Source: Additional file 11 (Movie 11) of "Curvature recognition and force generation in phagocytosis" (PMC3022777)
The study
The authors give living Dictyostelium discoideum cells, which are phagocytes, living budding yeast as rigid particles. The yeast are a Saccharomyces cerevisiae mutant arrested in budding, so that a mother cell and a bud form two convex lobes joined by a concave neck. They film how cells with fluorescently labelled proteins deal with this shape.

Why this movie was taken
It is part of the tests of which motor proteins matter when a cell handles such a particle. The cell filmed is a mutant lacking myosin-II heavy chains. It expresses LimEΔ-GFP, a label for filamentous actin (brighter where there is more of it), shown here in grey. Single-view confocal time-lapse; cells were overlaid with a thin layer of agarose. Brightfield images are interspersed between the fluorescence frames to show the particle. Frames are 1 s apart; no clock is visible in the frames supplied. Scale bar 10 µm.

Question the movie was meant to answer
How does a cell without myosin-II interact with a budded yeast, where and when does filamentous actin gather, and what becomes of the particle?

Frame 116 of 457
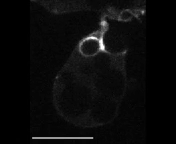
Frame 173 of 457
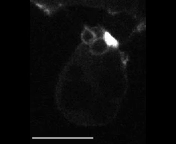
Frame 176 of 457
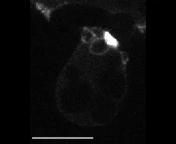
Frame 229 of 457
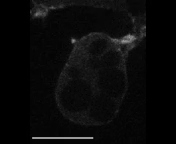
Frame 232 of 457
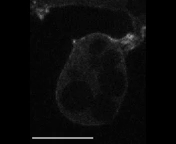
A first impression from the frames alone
The neck F-actin may act as an expanding wedge, with separation beginning before the mass dissolves. Seen: the neck bar does not narrow as a constricting ring would. It thickens to about twice its width, turns from a line into a block with a nearly straight outer face, and fills the space between the lobes in this section, while the larger lobe swings outward. Inference: if the original neck was short, a block this thick leaves little room for an intact neck, so the lobes may already be parting between about frames 131 and 174. Polymerization against two opposing membranes could pry or bend the neck, needing no contractile motor. An actin collar cut off-centre, with the neck intact in another plane, would look similar.

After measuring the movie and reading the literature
Thick actin at yeast neck: no wedging shown
A phagocyte without myosin-II packs a thick block of actin between the two halves of one budded yeast, but in another movie equally thick blocks formed in two attempts that failed to split the yeast, so the block's thickness does not show that the halves are being pried apart.

A budded yeast gives the amoeba two round lobes joined by a narrow neck. In this one cell without myosin-II, F-actin wraps the smaller lobe and gathers in the groove. The first reader's description holds: between frames 117 and 158 the actin grows from a 0.65 µm line to a block about 1.5 µm thick with a nearly straight outer face, while the larger lobe swings outward by about 30°. The block is display-saturated, so brightness and exact width are clipped. It is gone by frame 215.

What this movie cannot settle comes first. Neck integrity and force are not visible. The spacing test is mixed: 27.3±1.5 px at frame 1 and 28.5±0.8 at 174, no change beyond error, but about 30 px at 156-162 and only about 26 at 105 with a hand-set centre. Spacing after the block has gone (231) equals that at 174, so it does not time the break. The bud's fitted radius shrinks during the block, hinting at a shifted section.

The key argument for a wedge, that so thick a block leaves no room for an intact neck, fails in wild-type Movie 1. In 2 of 2 unsevered attempts a block 1.1-1.4 µm thick sits between the lobes. For the first particle spacing is 22.4-24.2 px with the block and 24.0-24.5 px after release as a linked pair. For the second, failure to sever is taken from the paper. In the single severing attempt, thickening from 3.5 to 9.5 px leaves spacing at 25.2-25.8 px. Two measurements lean the other way: spacing before that block was 23.1-25.4 px, and it later rose to 31.5 px under a full block. A late push is therefore not excluded; the swallowed lobe moving inward explains the rise as well.

Parting before the actin dissolves is seen in 2 of 2 wild-type severing events: Movie 1 and Movie 2, where the mother slips away while most of the neck actin remains. For the myosin-II-null cell it is inference.

The source paper shows this block and severing in Figure 11b and, for wild type, the block at 894-914 s beside a plot of lobe positions around severing from 883 s. It proposes inward constriction with myosin-I. Polymerization-driven constriction is also known in macrophages (PMC8585483).

Committed view: an ordinary neck collar, about 80%; wedge about 10%, its mechanism untested. A z-stack with a labelled yeast wall would decide.

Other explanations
A. Expanding wedge that pries the lobes apart, about 10%. For: thickening with outward swing; late spacing rise under a full block in Movie 1; main-movie spacing of about 30 px at 156-162. Against: most thickening in the severed attempt comes without spacing change; 2 of 2 unsevered particles carry equal blocks at normal spacing; main movie +0.2 µm at 174, within error.

B. Collar cut off-centre with an intact neck in another plane (part of the best explanation). For: bands with a gap in some frames of Movies 2 and 8; smaller fitted bud radius during the block; intact neck beneath an unbroken band in Movie 1. Against: no z-stack; the radius fit may be biased by the bright mass.

C. Inward squeezing by the collar, the authors' model. For: spacing steady, then a quick parting. Against: neck diameter is not resolved in any movie opened. Untested, and compatible with the best explanation.

D. Pulling or twisting. For: in Movie 1 the bud moves inward (x 110 to 104, y 45 to 49) while the mother moves about 2 px; in the main movie another cell's rim lies on the mother from about frame 154. Against: a wedge or recoil could also move the bud. Untested.

E. Saturation or blur. For: up to 83 clipped pixels. Against: plateau with short edges. A contributor only.

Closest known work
PMC3022777 (source, opened) is nearest: same cell, block and severing; it proposes inward constriction and does not measure block thickness against lobe spacing.
PMC8585483 (opened, selected passages): macrophage targets constricted by Arp2/3-driven actin teeth, with myosin-II mainly in late closure and one target bitten in two. Same: polymerization-driven force on a target. Differs: soft beads, mammalian cells, inward teeth.
PMC6684269 (search abstract only, not opened): type-I myosins promote actin growth in yeast endocytosis; only an analogy.
Left as new: only the measurement that block thickness and lobe spacing are uncoupled during growth, from 3 attempts in one wild-type movie.

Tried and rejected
- First Movie 1 fits of the mother in the unsevered attempt drifted to the frame edge (spacing 26-48 px, discarded); redone with masks and a movement limit. In the redone free-particle fits, frames 92 and 95 gave 28.2 and 25.8 px while the fit was still settling; excluded from the 24.0-24.5 range.
- Movie 1 after frame 234: bud fit scores fall and spacing reads 28.3 to 22.5 px; the bud is no longer reliably found, so not used.
- Lobe spacing as a clock in the main movie: rejected, since 174 and 231 are equal and 156-162 is larger than both.
- Cup-arc mother fits gave radii of 11-14 px, so they were not used for precise spacing.
- Movie 2 spacing changes little (31.2-32.7 px to frame 152), so sideways mother motion was used.
- Movie 6: magnification too low.

